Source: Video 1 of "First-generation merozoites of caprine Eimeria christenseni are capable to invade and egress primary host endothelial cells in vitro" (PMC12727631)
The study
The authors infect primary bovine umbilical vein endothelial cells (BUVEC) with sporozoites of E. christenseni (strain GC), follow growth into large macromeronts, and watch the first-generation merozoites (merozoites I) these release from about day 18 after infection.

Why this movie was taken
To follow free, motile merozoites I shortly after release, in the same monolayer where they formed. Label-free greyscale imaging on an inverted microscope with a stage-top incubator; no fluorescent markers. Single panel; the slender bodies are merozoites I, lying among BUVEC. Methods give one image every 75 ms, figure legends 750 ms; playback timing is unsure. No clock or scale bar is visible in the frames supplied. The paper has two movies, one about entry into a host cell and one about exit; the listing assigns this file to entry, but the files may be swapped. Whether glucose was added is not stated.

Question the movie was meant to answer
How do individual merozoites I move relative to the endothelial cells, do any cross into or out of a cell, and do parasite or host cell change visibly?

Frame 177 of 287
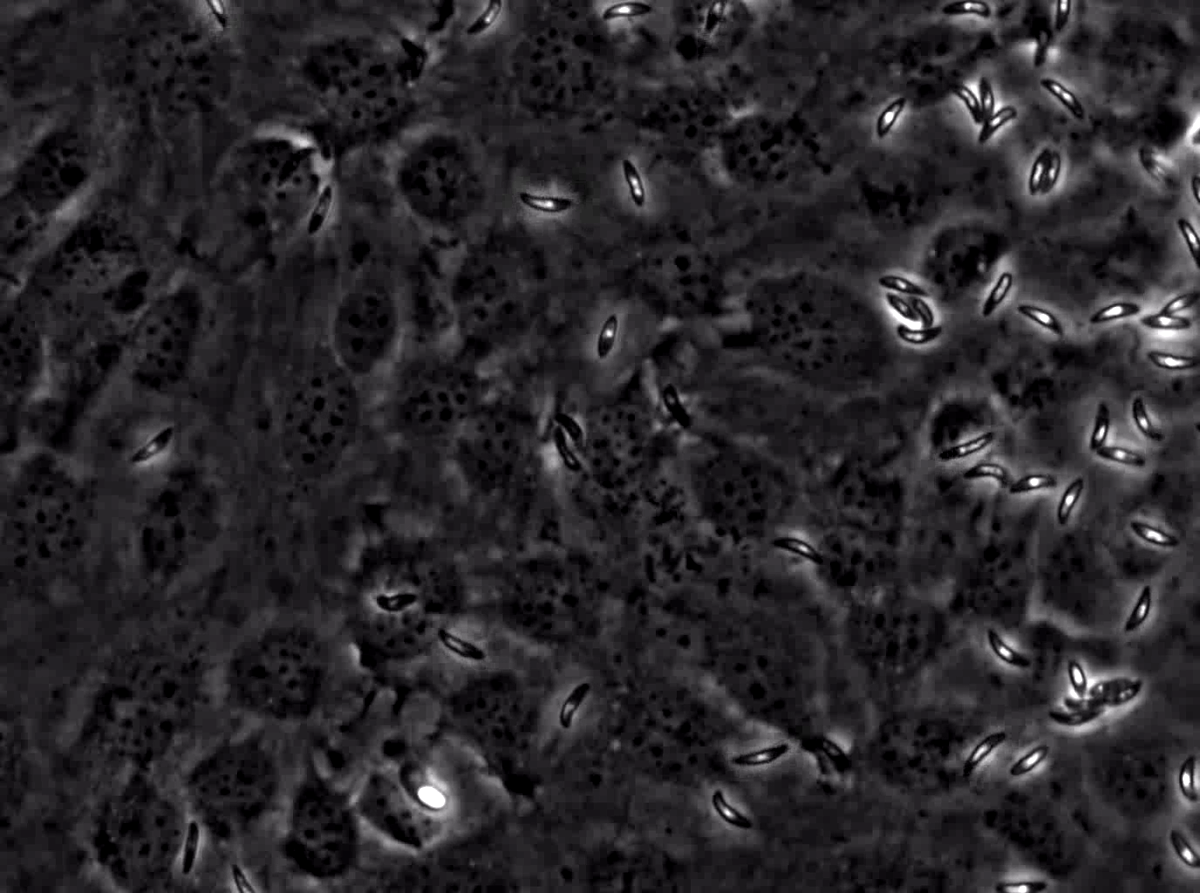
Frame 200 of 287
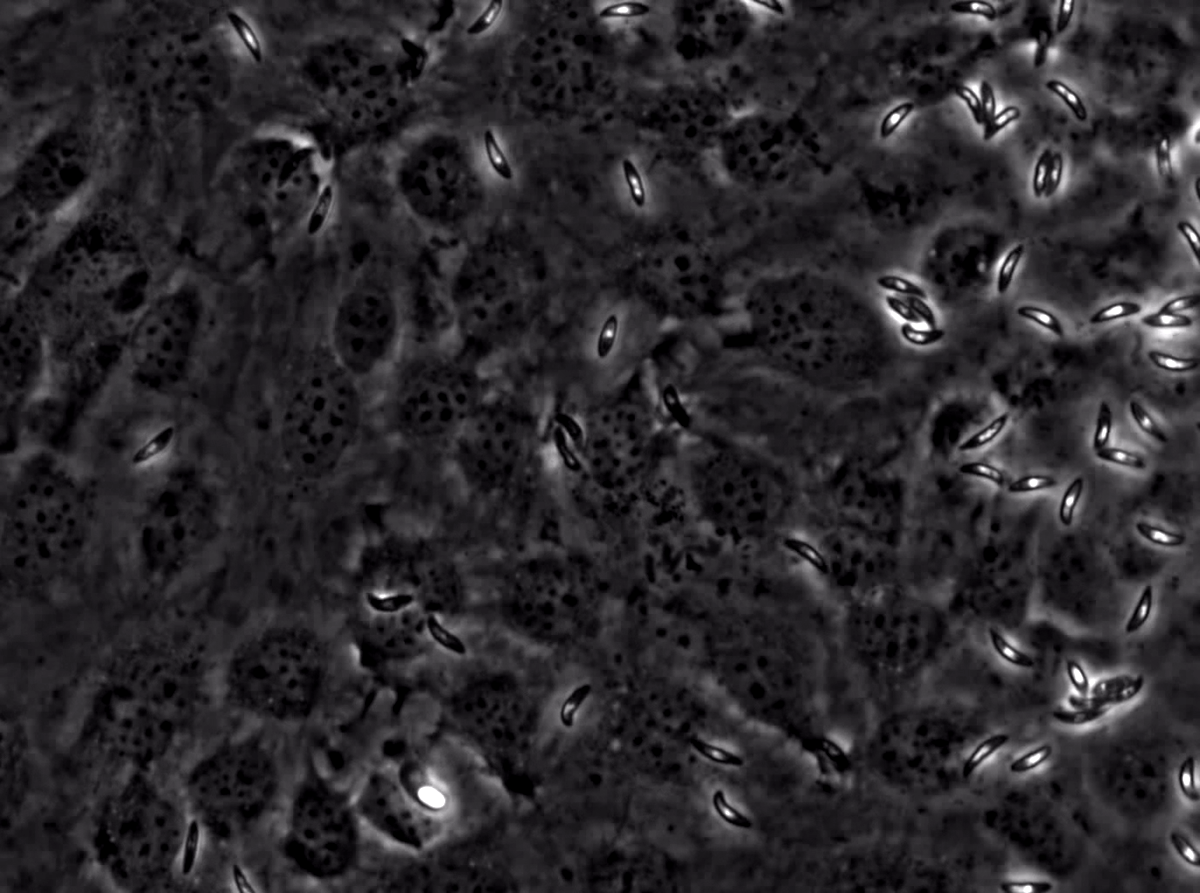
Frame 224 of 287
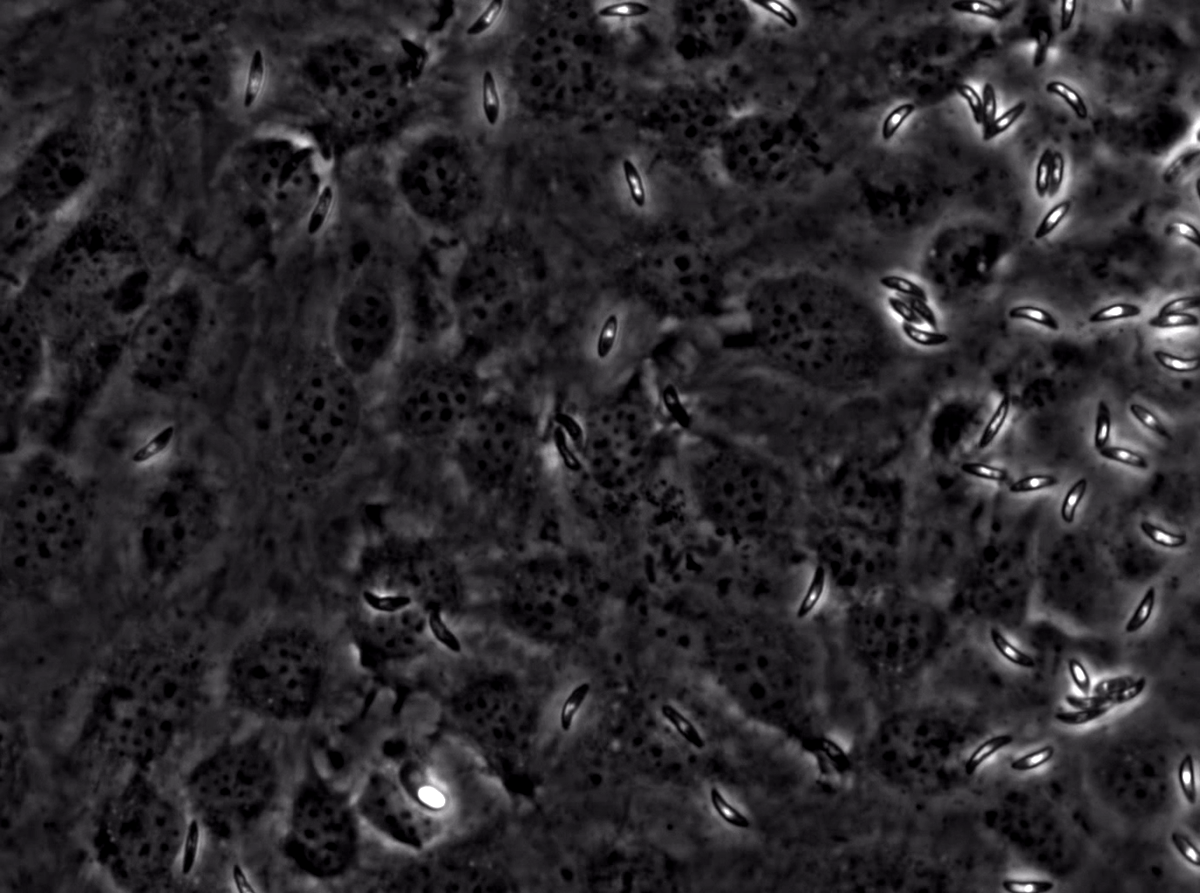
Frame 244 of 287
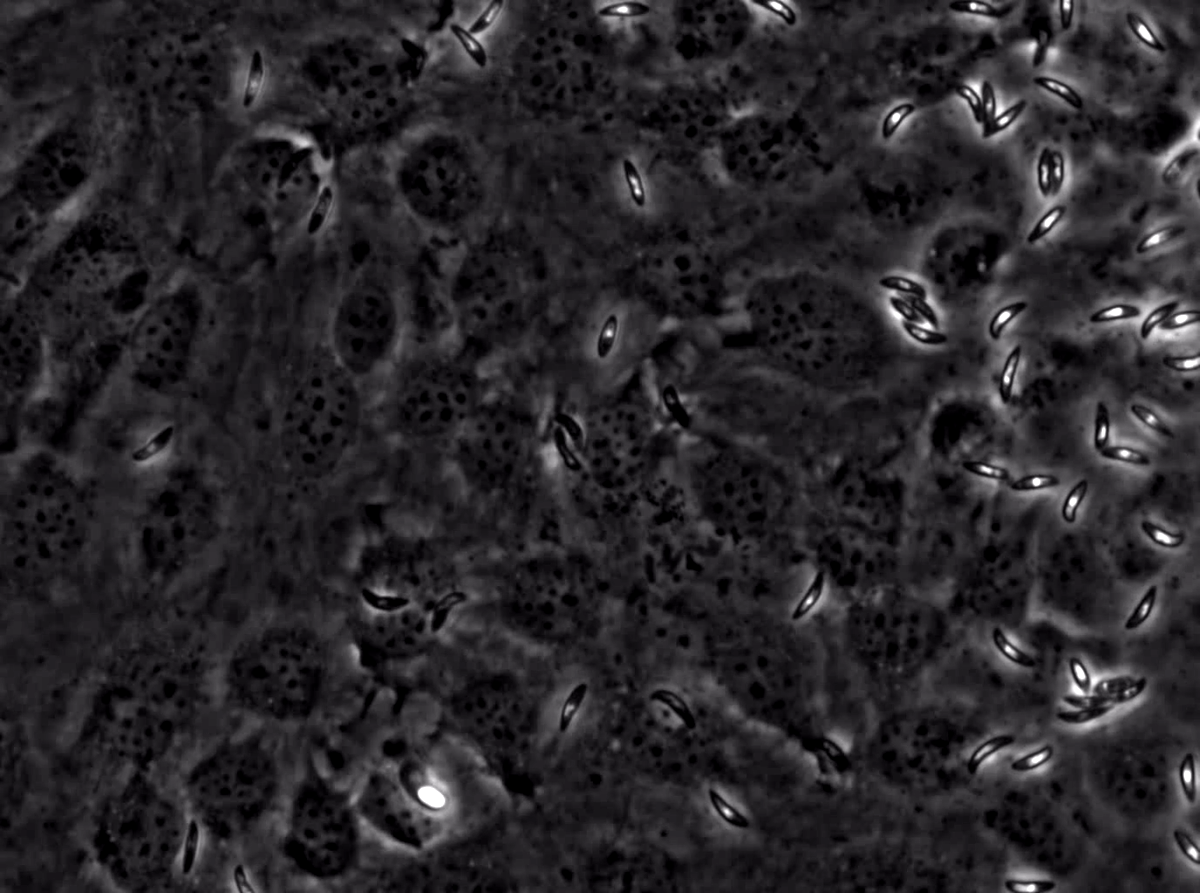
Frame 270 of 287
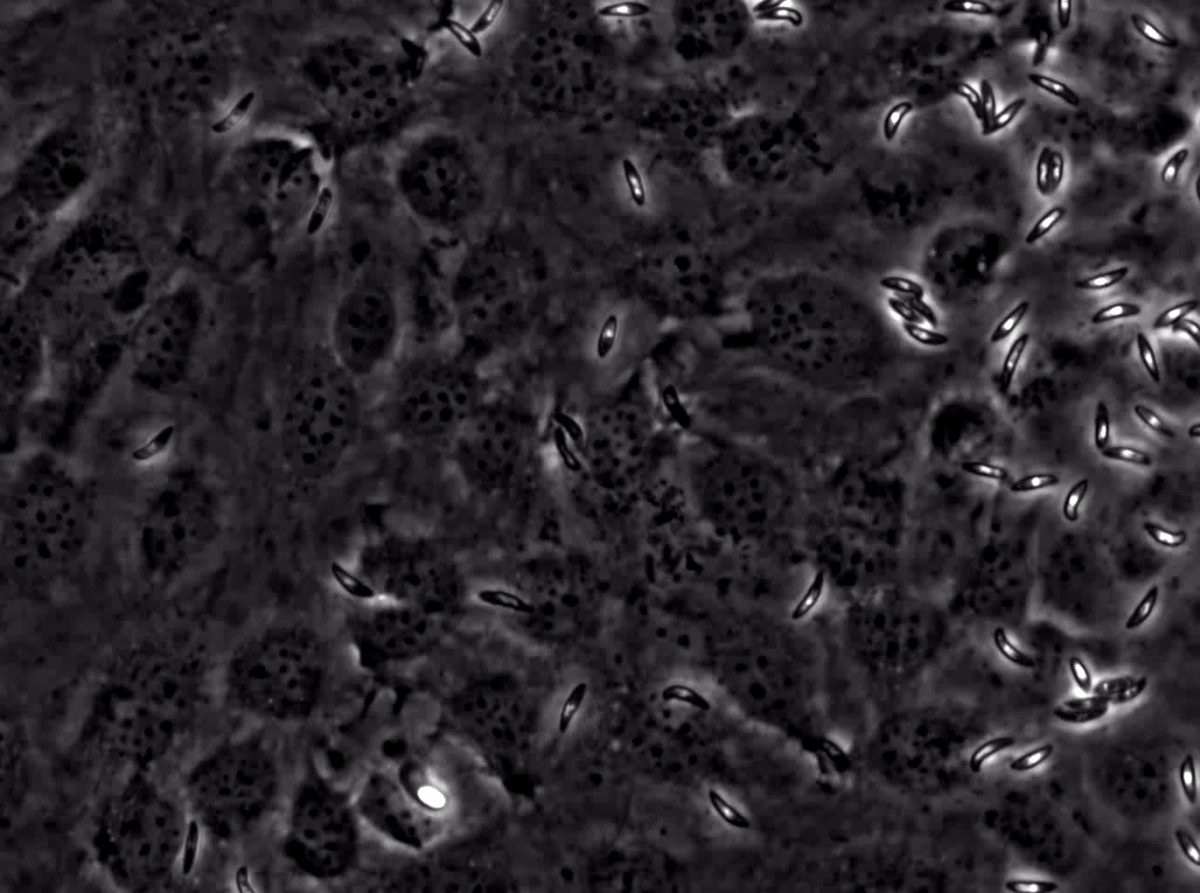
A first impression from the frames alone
A resting merozoite kinks, springs open and leaves its site over a host nucleus: probable exit without host cell lysis. Seen: the parasite is dark, without a halo and still until about frame 170. It then notches, kinks (178-194), opens between frames 194 and 195, stays partly held, and glides off (about 256-270). It ends longer, straighter and haloed, while the host cell neither retracts nor lyses. Inference: the held bend, sudden release, lasting hold at the rear and gain in length suggest a confined body coming out front first. The exit seems to have two steps: the front is freed, there is a pause of about 60 frames, then the rear is freed. Known: in other apicomplexans, motile stages can cross cells without dividing. Exit of a first-generation merozoite from an intact cell would be notable. A surface parasite losing its grip, or tilting, is not excluded.

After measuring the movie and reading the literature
Parasite leaves living host cell: already reported
In one of one event seen, a young Eimeria parasite lying over a host cell nucleus bends, snaps its front end free and glides off, leaving a pale footprint and no visible host cell collapse; the source paper shows this same event in its Figure 4 as an exit, although no membrane test proves the parasite was inside.

Untested first: neither movie has a membrane marker, depth information or a wound dye, so that the parasite was inside its host is inferred. What is seen is one event, and the authors already show it as an exit in Figure 4.

A slender merozoite lies within the outline of a speckled host nucleus. It bows slowly, distinguishable from control patches by frames 121-130, notches between about 160 and 194, and springs open in a single frame. At 194->195 the target changes about six times more than in the step before while the rest of the field does not, so no frame was dropped. Its front then creeps for about 60 frames; this is not a true pause. Between about 256 and 270 it glides off, its core brightens, and a pale footprint stays behind while the nuclear outline does not visibly alter. A bright rim was present from the start. Length rises from 33 to about 46 pixels, but a thin dark line at the left tip occupies the place the freed tip later fills, so some of this may be a tip that was hidden or bent.

Was it inside? The other movie supports it. A haloed merozoite glides onto the same place, as matched by surrounding landmarks, and its core dims from 154 to 35. The authors state it is the same parasite 12 minutes earlier; the files are swapped relative to their legends. The footprint is the best sign within this movie: 3.7 to 4.4 times the surround, against about 1.6 at two departures by the visiting merozoite. That control is small.

Three results weigh against. Abrupt one-frame jumps occur in at least four other places by frame 82, so a spring is no signature of exit. The visitor, said to have failed to enter, bends and darkens at the nuclear edge and then recovers. It was also dark over a neighbouring nucleus and brightened on leaving, without a lasting footprint. Darkness over a nucleus is therefore weak evidence. I put exit from an unlysed cell at 70% for this one parasite, and claim nothing for merozoites in general.

What is left beyond the paper is modest: the timing of the release, and that the resident began to change before the visitor reached its cell, which leaves the suggested trigger unproved. Related behaviour is known from E. bovis sporozoites and Plasmodium sporozoites.

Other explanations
Parasite on or under the cell, pressed against the raised nuclear region, then gliding off, about 25%. For: contrast depends on height and background; the visitor, which the authors say failed to enter, bends and darkens at the nuclear edge at 220-244 and then regains its core, and was dark and bent over a neighbouring nucleus in frames 1-118 before brightening at 122-134; abrupt jumps are common in the field. A footprint could also be a dent in the cell. Against: the visitor left no lasting footprint at its neighbouring nucleus (site 16 against background 17-20 at frames 145-200).
Local tilt or focus change, about 4%: global focus and drift are excluded by control patches; tilt may explain some of the length gain.
Codec or splice artefact, about 1%: at 194->195 the rest of the field does not jump.

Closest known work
PMC12727631 (opened): the same event and the same conclusion; what is left is only frame-by-frame measurement and the earlier onset. PMC8319763 (opened in passages): E. bovis sporozoites in the same host cell type stay undeveloped, occasionally egress and re-infect; different stage and species. PMC2963283 (opened): Plasmodium berghei sporozoites cross hepatocytes and endothelial cells, some wrapped in host membrane; different stage, with membrane markers. PMC5618198 and PMC2279260: abstracts only. The original E. bovis and P. yoelii papers, refs 13 and 22, were not found or opened.

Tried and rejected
First tracker merged target and nucleoli. Visitor and Video_2 tracking largely failed, so those rest on images and core brightness at hand-placed positions. Whole-image matching of the host nucleus between movies failed (0.43-0.47, far-off positions), though three control regions matched; repeated with a restricted search and parts free of the parasite it matched at 0.73-0.83 with shifts of 3-10 px, and 0.56-0.64 for the whole region. Footprint search found only 3 departures from 38 detections, one being the resident itself, so it is a weak control. The step near frame 80 also appears in controls and is treated as codec refresh. Dropped frame at 194-195 rejected. Searches for earlier Eimeria merozoite traversal found only the source paper.

